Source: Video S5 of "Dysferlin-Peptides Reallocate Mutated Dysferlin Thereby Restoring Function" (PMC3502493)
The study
Dysferlin is a muscle membrane protein involved in calcium-dependent repair of the sarcolemma (the muscle cell's plasma membrane). The authors study dysferlin missense mutations in cultured cells, test short dysferlin-derived peptides joined to the cell-penetrating peptide TAT, and wound myotubes by laser or by atomic force microscopy.

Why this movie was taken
It is the normal control for the atomic force microscopy wounding. Primary human myotubes from a person without dysferlin mutations, with no peptide mentioned, are kept at 37°C. A silicon cantilever (the dark brown bar at upper left in the first and last frames) is used to make a 2 µm longitudinal cut in the membrane at a force of 40 nN. Camera view through a 40× objective; no fluorescent marker is described. The green box in the main view appears to be shown enlarged in the green-framed inset at lower left. The printed clock runs from 0 to 111 s; no scale bar is visible in the two frames seen.

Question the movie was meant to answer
What happens at the wounded site of a normal myotube after a small mechanical cut, and over what time?

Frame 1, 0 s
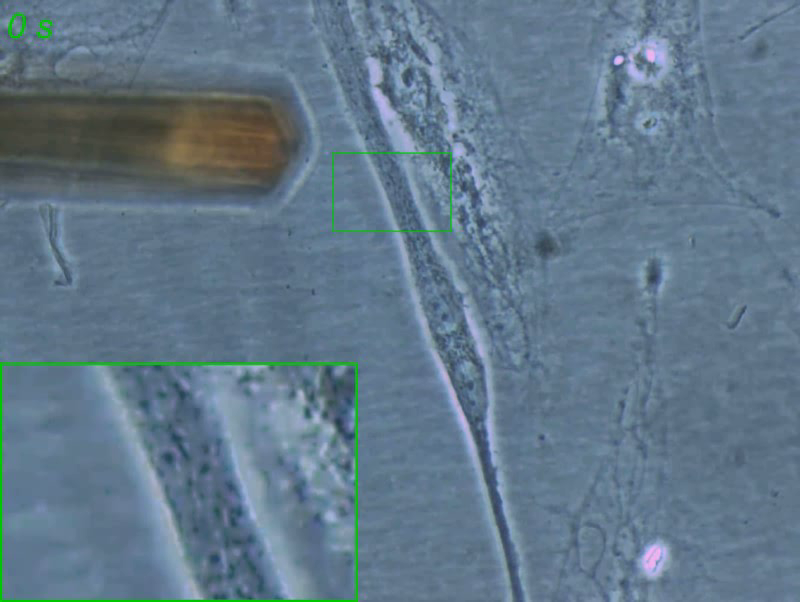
The target is a living human myotube, a long muscle cell made by fusion of myoblasts. Its sarcolemma holds millimolar calcium outside and roughly 100 nM inside, so any hole admits calcium at once. In muscle generally, that influx is the repair signal: vesicles and membrane are recruited to the tear, dysferlin senses calcium through its C2 domains and promotes membrane docking and fusion, and annexins and MG53 help build the patch, while cortical actin is remodelled around it. If sealing fails, calcium drives hypercontraction and proteolysis. This donor has no dysferlin mutations, so the 2 µm cut tests the normal response and its timing.

For now the myotube appears intact. It is slender and spindle-shaped, with a thicker stretch holding pale rounded bodies, probably nuclei, and a taut, tapering end. In the enlarged segment both borders run smooth and unbroken, and fine granules, likely mitochondria and vesicles, are spread through the cytoplasm without clustering; there is no bleb or gap. The cantilever still lies beside the cell, clear of it. A broader, coarsely granular cell lies alongside. Contrast comes from refractive differences, so calcium, dysferlin and the membrane itself are not seen directly; repair must be inferred from shape and granule behaviour.

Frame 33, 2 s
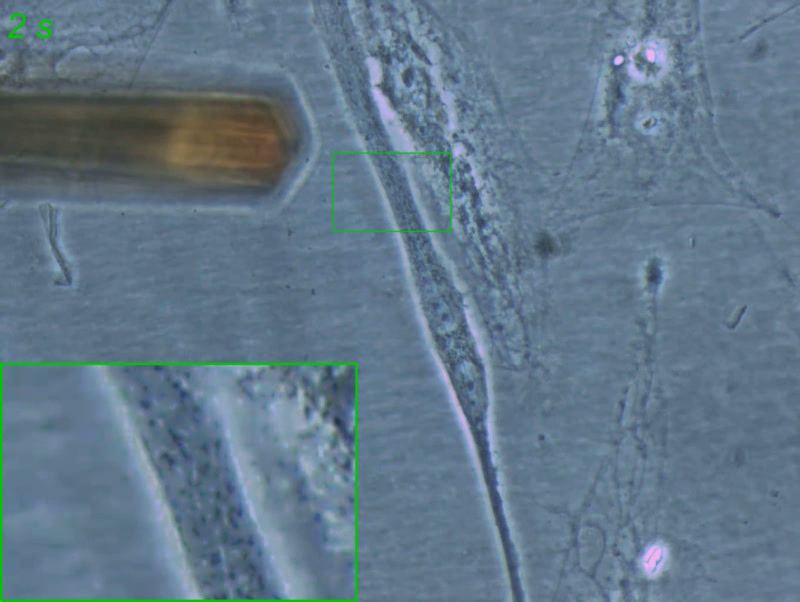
The myotube remains in its resting, unwounded state over these two seconds. The cantilever stays clear of it, both borders of the enlarged segment remain smooth, and the cell neither shortens nor blebs, so nothing suggests a calcium leak large enough to trigger contraction.

Within the cytoplasm, the granules keep their overall spread, although individual ones look slightly rearranged or sharper by 2 s. Some of this is probably the normal jitter of vesicles and mitochondria, confined between cytoskeletal filaments and moved short distances by motors, but a small focus change would look similar. None of them gather at the cell border, as might be expected if membrane were being recruited to a tear. This gives a short baseline: granule shuffling this small cannot later be counted as a repair response, whereas a lasting dent, bulge or local granule build-up could be.

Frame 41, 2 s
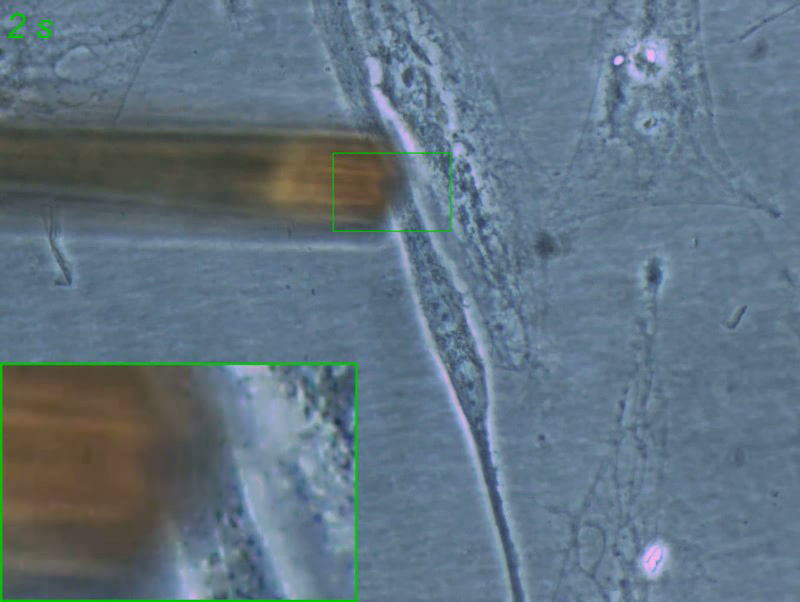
The myotube now lies partly beneath the cantilever, at the segment chosen for wounding, but it shows no sign yet that its membrane has been opened. The lever reached it in less than a second and hides the near border and part of the cytoplasm. The far border keeps its smooth course, and the nucleus-bearing stretch and tapering end have not shifted, bent or shortened, so the cell remains well anchored and is not being dragged sideways. Contact itself cannot be confirmed, because the tip works out of sight under the lever.

If the tip is pressing, the load is first borne by the sarcolemma and the cortical actin and dystrophin-linked scaffold beneath it. Lipid bilayers generally stretch only a few percent before rupturing, so a sharp tip at 40 nN could tear a very local patch while the rest of the cell stays still. Calcium would then enter within milliseconds, unseen here. The granules still visible beside the lever do not cluster.

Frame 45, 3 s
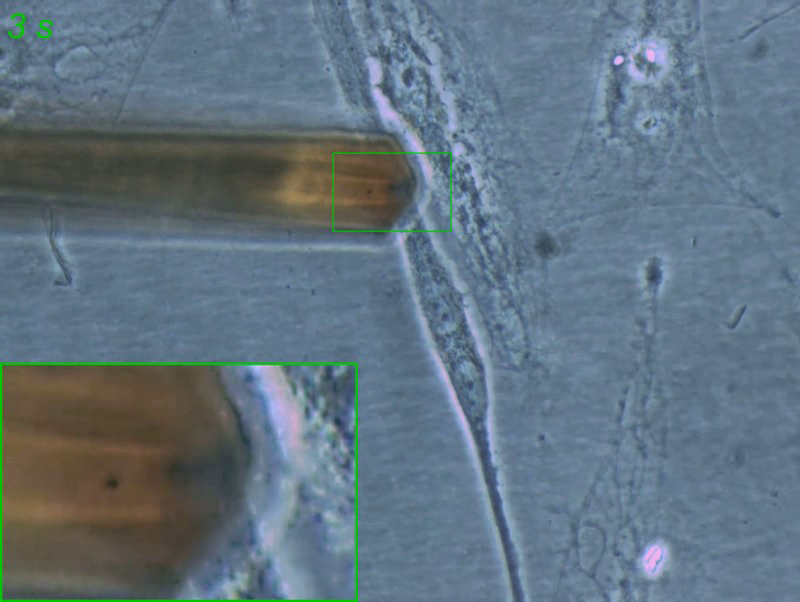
The myotube now has the cantilever down on it, and the parts of it that can be seen do not move. The lever comes into sharper focus and stops within a fraction of a second, as expected if it has reached the cell's surface. A dark point under it, probably the tip, sits over the near half of the cell. The nucleus-bearing stretch, the tail and both borders just beyond the lever keep their positions, and the neighbouring cell is not pushed aside. Any indentation is therefore confined to the hidden patch, probably borne by the cortical actin and dystrophin-linked scaffold and by adhesions to the dish.

The bright curve around the lever end resembles a bowed cell border, but it is the lever's own optical halo: it follows the same outline when the lever is free, and here it crosses the cytoplasm. It is not evidence that the cell bends. No bleb, granule build-up or contraction is visible, so whether the sarcolemma has opened must be judged once the lever lifts.

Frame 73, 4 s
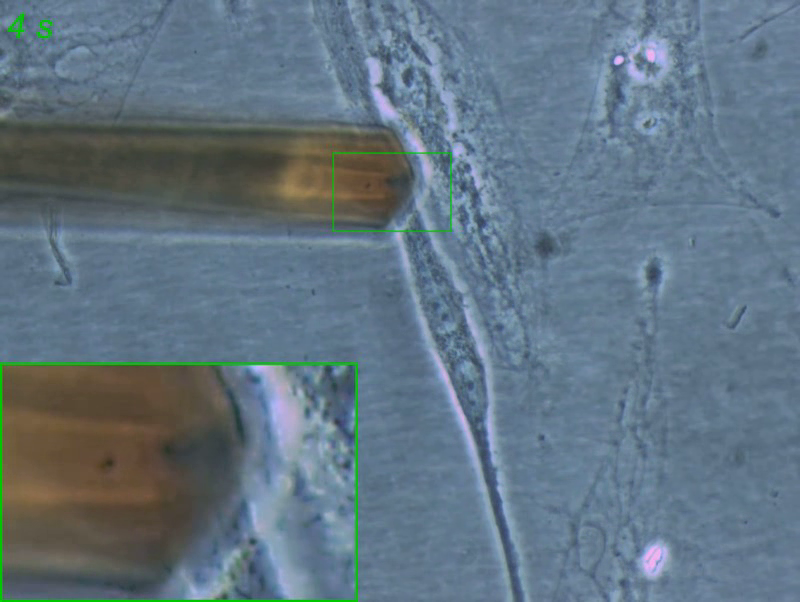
The myotube is first held under a stationary tip for about a second; then the cantilever slides along its long axis for the next second, which is probably the longitudinal cutting stroke. The lever travels about 7% of its own width, nearly a quarter of the myotube's width, toward the end away from the taut tail. The dark point that probably marks the tip moves with it, in the near half of the cell. If this slide is the stated 2 µm cut, the tip moves at roughly 2 µm per second and the cell is about 9 µm wide here.

The nucleus-bearing stretch and tail are not dragged along, so the tip is either slipping over the surface or shearing through the sarcolemma and cortical actin while adhesions hold the cell in place. If the bilayer has opened, calcium is entering and could already be activating annexins and dysferlin, which are invisible here. The newly exposed cytoplasm shows no bleb, outflow of granules or contraction, and the cut itself is still hidden beneath the lever.

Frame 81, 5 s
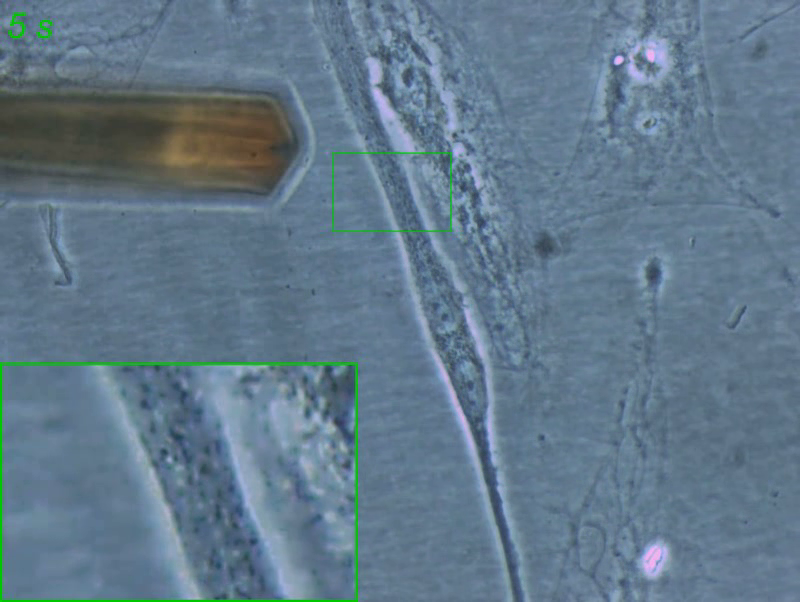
The myotube is uncovered as the cantilever lifts, and it carries a small bright fleck where the tip had worked. The fleck lies in the near half of the cell, on the short track just followed by the tip, with dark granules beside it. It was not there before contact, and it is now the brightest point in the cytoplasm, with about twice the local contrast seen at that place earlier. It could be a pucker, nick or tiny protrusion of the sarcolemma at the cut, or a refractile vesicle or bit of debris shifted by the tip. Its place and timing make a local mark of the stroke more likely than chance.

The damage, if any, is confined there. Both borders are continuous and where they were before contact, with no blebbing at the margin, spilling granules or shortening, so the cell was not visibly deformed outside the patch under the lever. If the membrane was opened, calcium has been entering for up to a second or so and vesicle fusion may be starting unseen; how long the fleck lasts is the thing to follow.

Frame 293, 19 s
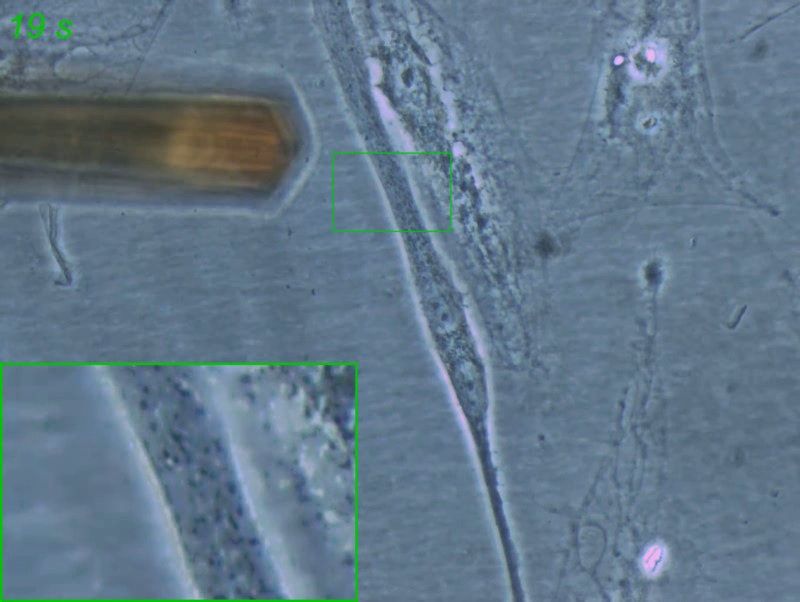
The bright fleck at the tip site fades within about a second and a half of lift-off, the main change after the stroke. By about 6.5 s it is close to the ordinary granule texture, while granules elsewhere in the segment keep their contrast, so a general focus change is unlikely. Fading would fit a small nick or pucker closing and flattening; calcium-triggered repair in other wounded cells can reseal the membrane within a few seconds (PMC3776555). A displaced vesicle or a crease relaxing would look the same.

From about 17 s a tiny bright point is visible again at nearly the same place. It may be a vesicle or a residual surface irregularity, and it shows that the spot did not simply vanish for good.

Otherwise the myotube holds its shape for 14 s. Both borders stay continuous and the nucleus-bearing stretch and tail neither shorten nor thicken, so a large, persistent calcium leak is unlikely, since that would be expected to cause contraction or blebbing. Granules keep shuffling over short distances.

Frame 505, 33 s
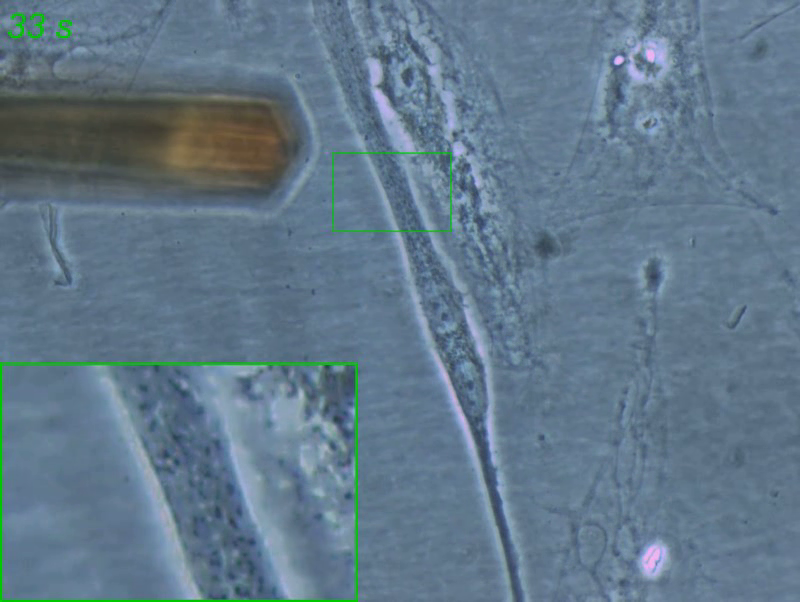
The myotube stays stable through about 28 s after the stroke, with no spreading wound response. Both borders of the contacted segment remain smooth, and the nucleus-bearing stretch and taut tail keep their width and position. This makes a large, persistent calcium leak less likely, since sustained calcium entry would be expected to drive contraction or blebbing.

The tiny bright point at the tip site, in the near half of the cell, stays in place until about 27 s without growing and then sinks back to ordinary texture. It could be a last surface irregularity smoothing out, or simply a vesicle moving out of focus. Around it the granules continue their short-range shuffling without streaming toward a border or collecting in a patch, and they fill the segment fairly evenly by 33 s.

If the sarcolemma was cut, resealing may already be complete, with any remaining actin and membrane remodelling too fine to see; an unbroken membrane remains possible.

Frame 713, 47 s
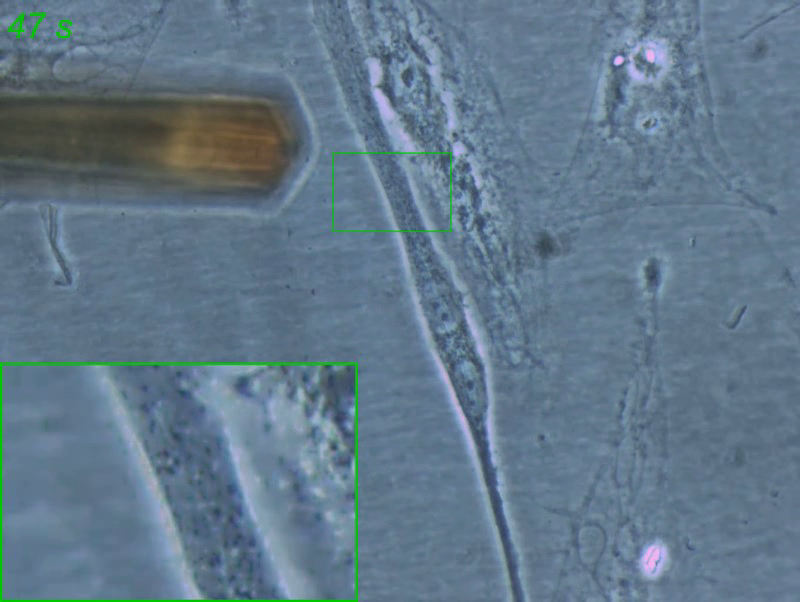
The myotube remains stable about 42 s after the stroke, its borders continuous and its tail neither shortened nor thickened, so delayed calcium-driven contraction or blebbing has not appeared.

The main change is a modest redistribution of granules. From about 40 s, a stretch of cytoplasm beside the far border of the contacted segment looks smoother and sparser, and it stays so through 47 s. Vesicles may have drifted away or fused with the membrane, or a local actin meshwork may be excluding them, but slight defocus could do the same. Granules in the neighbouring cell also rearrange, so this need not be a wound response.

At the tip site the bright point is now hardly above ordinary texture. A few dark granules lie around it, no denser than in the same place before contact, so they do not amount to a growing repair patch. Successful resealing and a cut that never opened the membrane still look alike.

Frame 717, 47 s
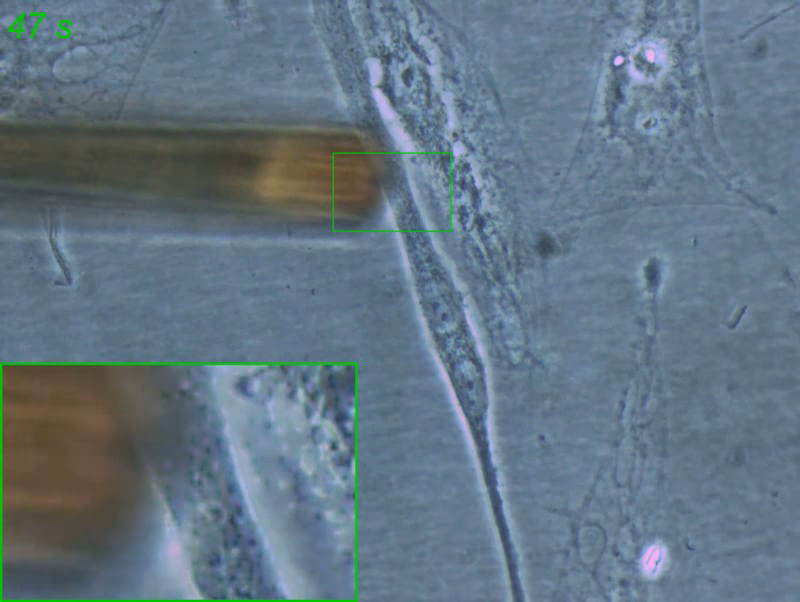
The myotube is about to be loaded a second time at the same segment, and it is not yet visibly disturbed. The cantilever blurs, as if lifted, and then swings in until its end overlaps the near border, all within the same clock second. It is still out of focus, so the tip is probably hovering above the cell and little or no force is reaching the cortical actin and dystrophin-linked scaffold. The brighter near border just below the lever is more likely its optical halo than bulging cytoplasm.

The granules still in view stay scattered, and the tail and nucleus-bearing stretch do not move, so this stroke starts from a calm, unshortened cell whose bright mark from the first stroke has faded. Any repair after this contact must be timed afresh.

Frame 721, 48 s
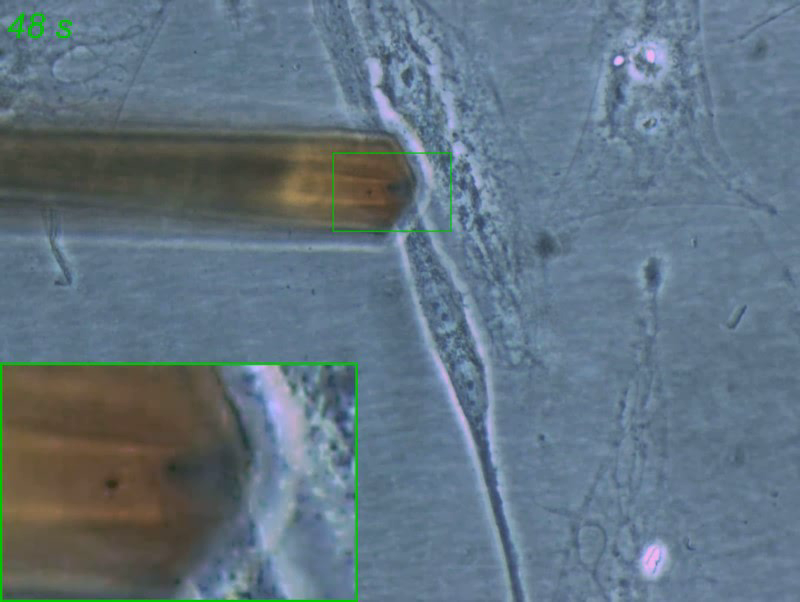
The myotube is now loaded for a second time, and the effect is again hidden beneath the cantilever. Within about a quarter of a second the lever comes into focus, covers most of the cell's width and stops, with the dark point that probably marks the tip over the same part of the near half as in the first stroke. The same small patch of sarcolemma and cortex is therefore being tested again.

The nucleus-bearing stretch, the tail, both borders beyond the lever and the neighbouring cell all hold their positions. The strain is thus local, probably confined by the actin and dystrophin-linked scaffold and by adhesions. The bright curve round the lever end is its optical halo, as in the first contact, and not a bulging border. No bleb or spilled granules appear beside the lever, so calcium entry remains a guess until it lifts.

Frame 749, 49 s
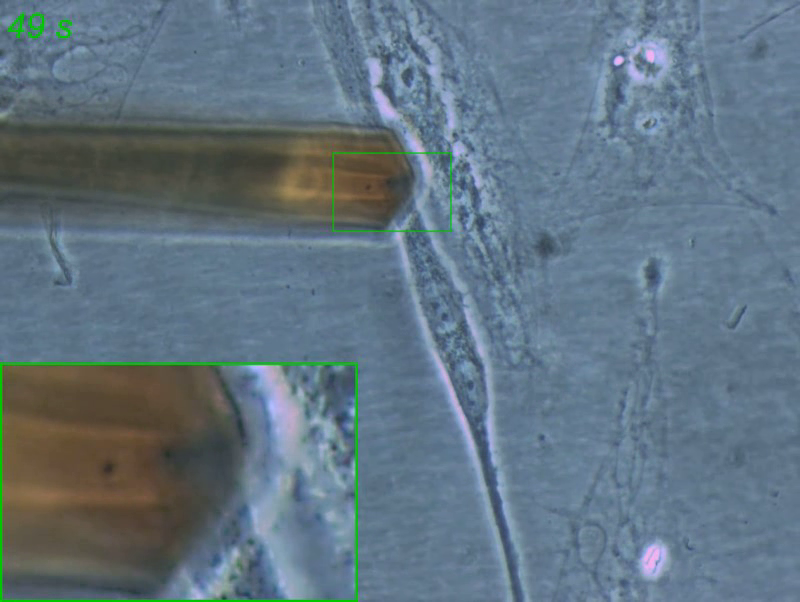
The myotube is first held under a stationary tip for about a second, then stroked along its length, a repeat of the first stroke. The lever slides away from the taut tail by about the same distance and at about the same speed as before, probably making the second longitudinal cut. The dark point under it retraces the earlier track in the near half of the cell, so the same patch of sarcolemma and cortical actin is being sheared.

The nucleus-bearing stretch and tail keep their place. Adhesions are probably holding the cell as the tip slips over or tears through the surface. A little more granular cytoplasm is uncovered on the tail side, with no bleb, spilled granules or contraction. Any tear would already be admitting calcium, but the track remains hidden, so neither rupture nor the start of repair can be judged yet.

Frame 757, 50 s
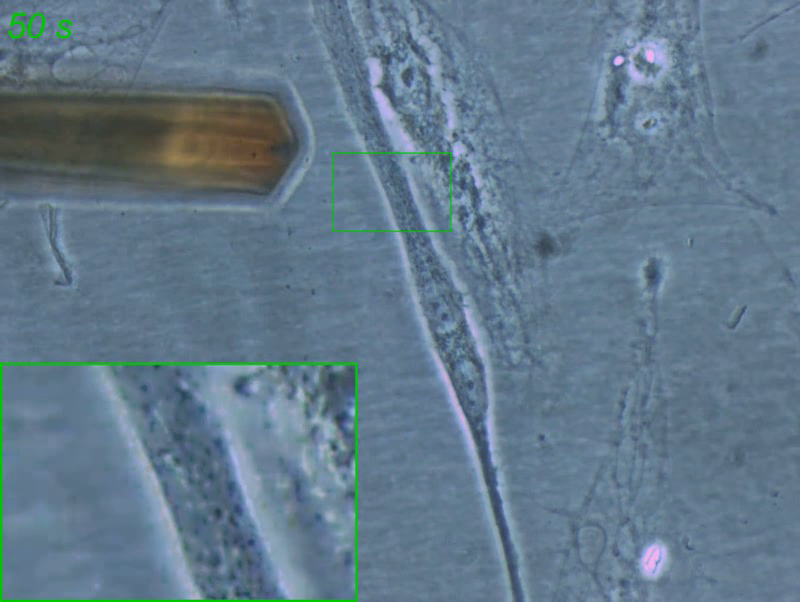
The myotube is uncovered a second time, and a pale mark again lies where the tip had worked. It is a short, irregular streak in the near half of the cell, roughly along the long axis, with its brightest point almost exactly where the fleck appeared after the first stroke, though less bright. Repetition at the same place and moment makes a mark of the stroke more likely than a chance gap between granules. It could be a slit, crease or pucker in the sarcolemma and cortex, or material moved by the tip.

Both borders are continuous and unchanged from before contact, without blebbing, spilled cytoplasm or shortening, so any injury is confined to this spot. If it is a tear, calcium has just entered and vesicle recruitment may be starting unseen. Fading of the streak over the coming seconds would be consistent with resealing, though not proof of it.

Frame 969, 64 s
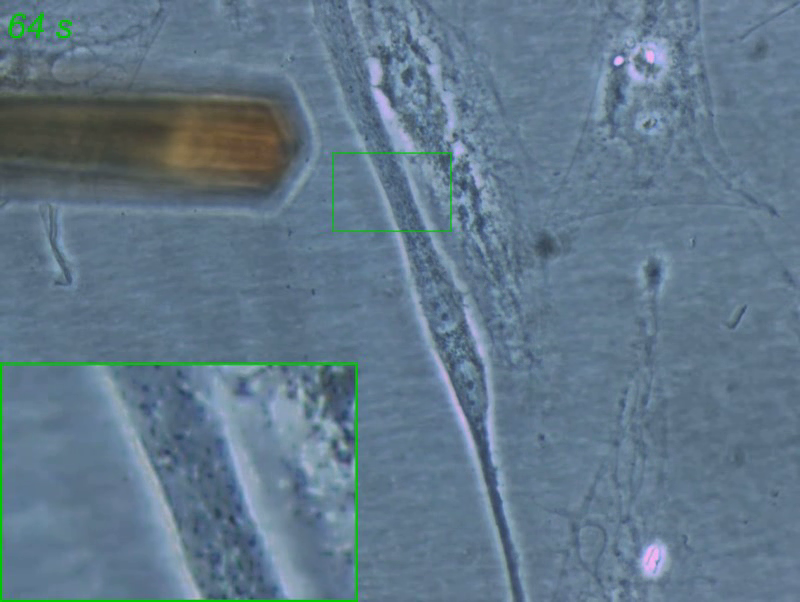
The pale streak at the tip site fades within about a second, and the myotube then holds its shape for the rest of the 14 s after the second stroke. By about 51 s the spot is no brighter than the granule texture around it, and by 64 s that part of the cytoplasm shows only scattered dark granules with smooth grey gaps between them. This repeats the quick fading after the first stroke. It would fit a small slit or pucker closing through vesicle fusion and annexin assembly; in muscle cells, annexin A2 reaches an injury within seconds (PMC7565960). A crease flattening would look the same, so the time is that of the mark, not of a measured seal.

Both borders of the loaded segment stay smooth and continuous, and the tail and nucleus-bearing stretch neither shorten nor swell. This argues against a large tear left open, since sustained calcium entry would be expected to drive contraction or blebbing. No granules gather into a patch.

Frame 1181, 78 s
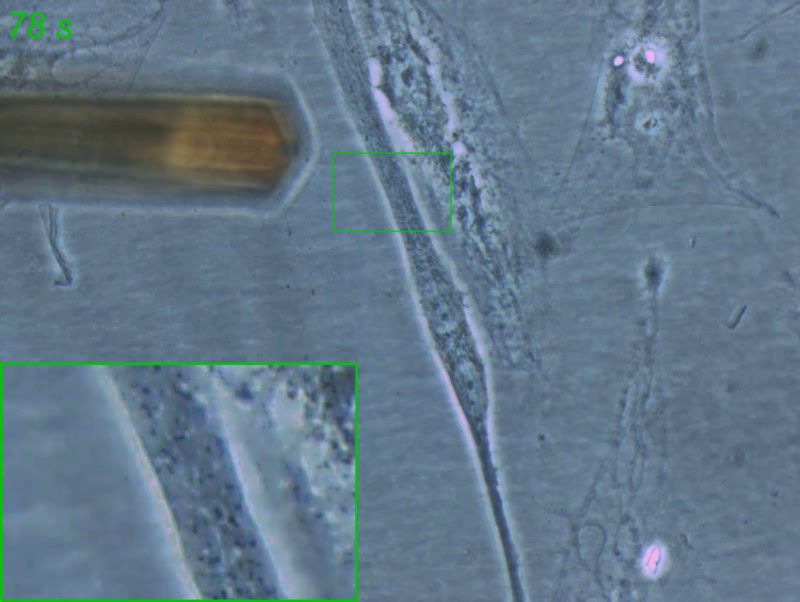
The myotube stays stable through about 28 s after the second stroke, with no visible wound response. Both borders of the loaded segment remain smooth and continuous, and the tail and nucleus-bearing stretch keep their width and position. The calm after the first stroke is thus repeated, making a large tear with sustained calcium entry less likely, since that would be expected to drive contraction or blebbing.

The granules still shuffle over short distances, without streaming toward a border or building a patch. A small smooth area toward the far border persists throughout, perhaps because local actin or an organelle excludes granules. A similar sparse stretch was present before the second stroke, so it cannot be assigned to this cut.

If the sarcolemma was opened, dysferlin- and annexin-assisted sealing could already be finished, since small tears in other cells can close within this time. An unbroken membrane would look the same, so the shape shows survival of the loading, not the repair itself.

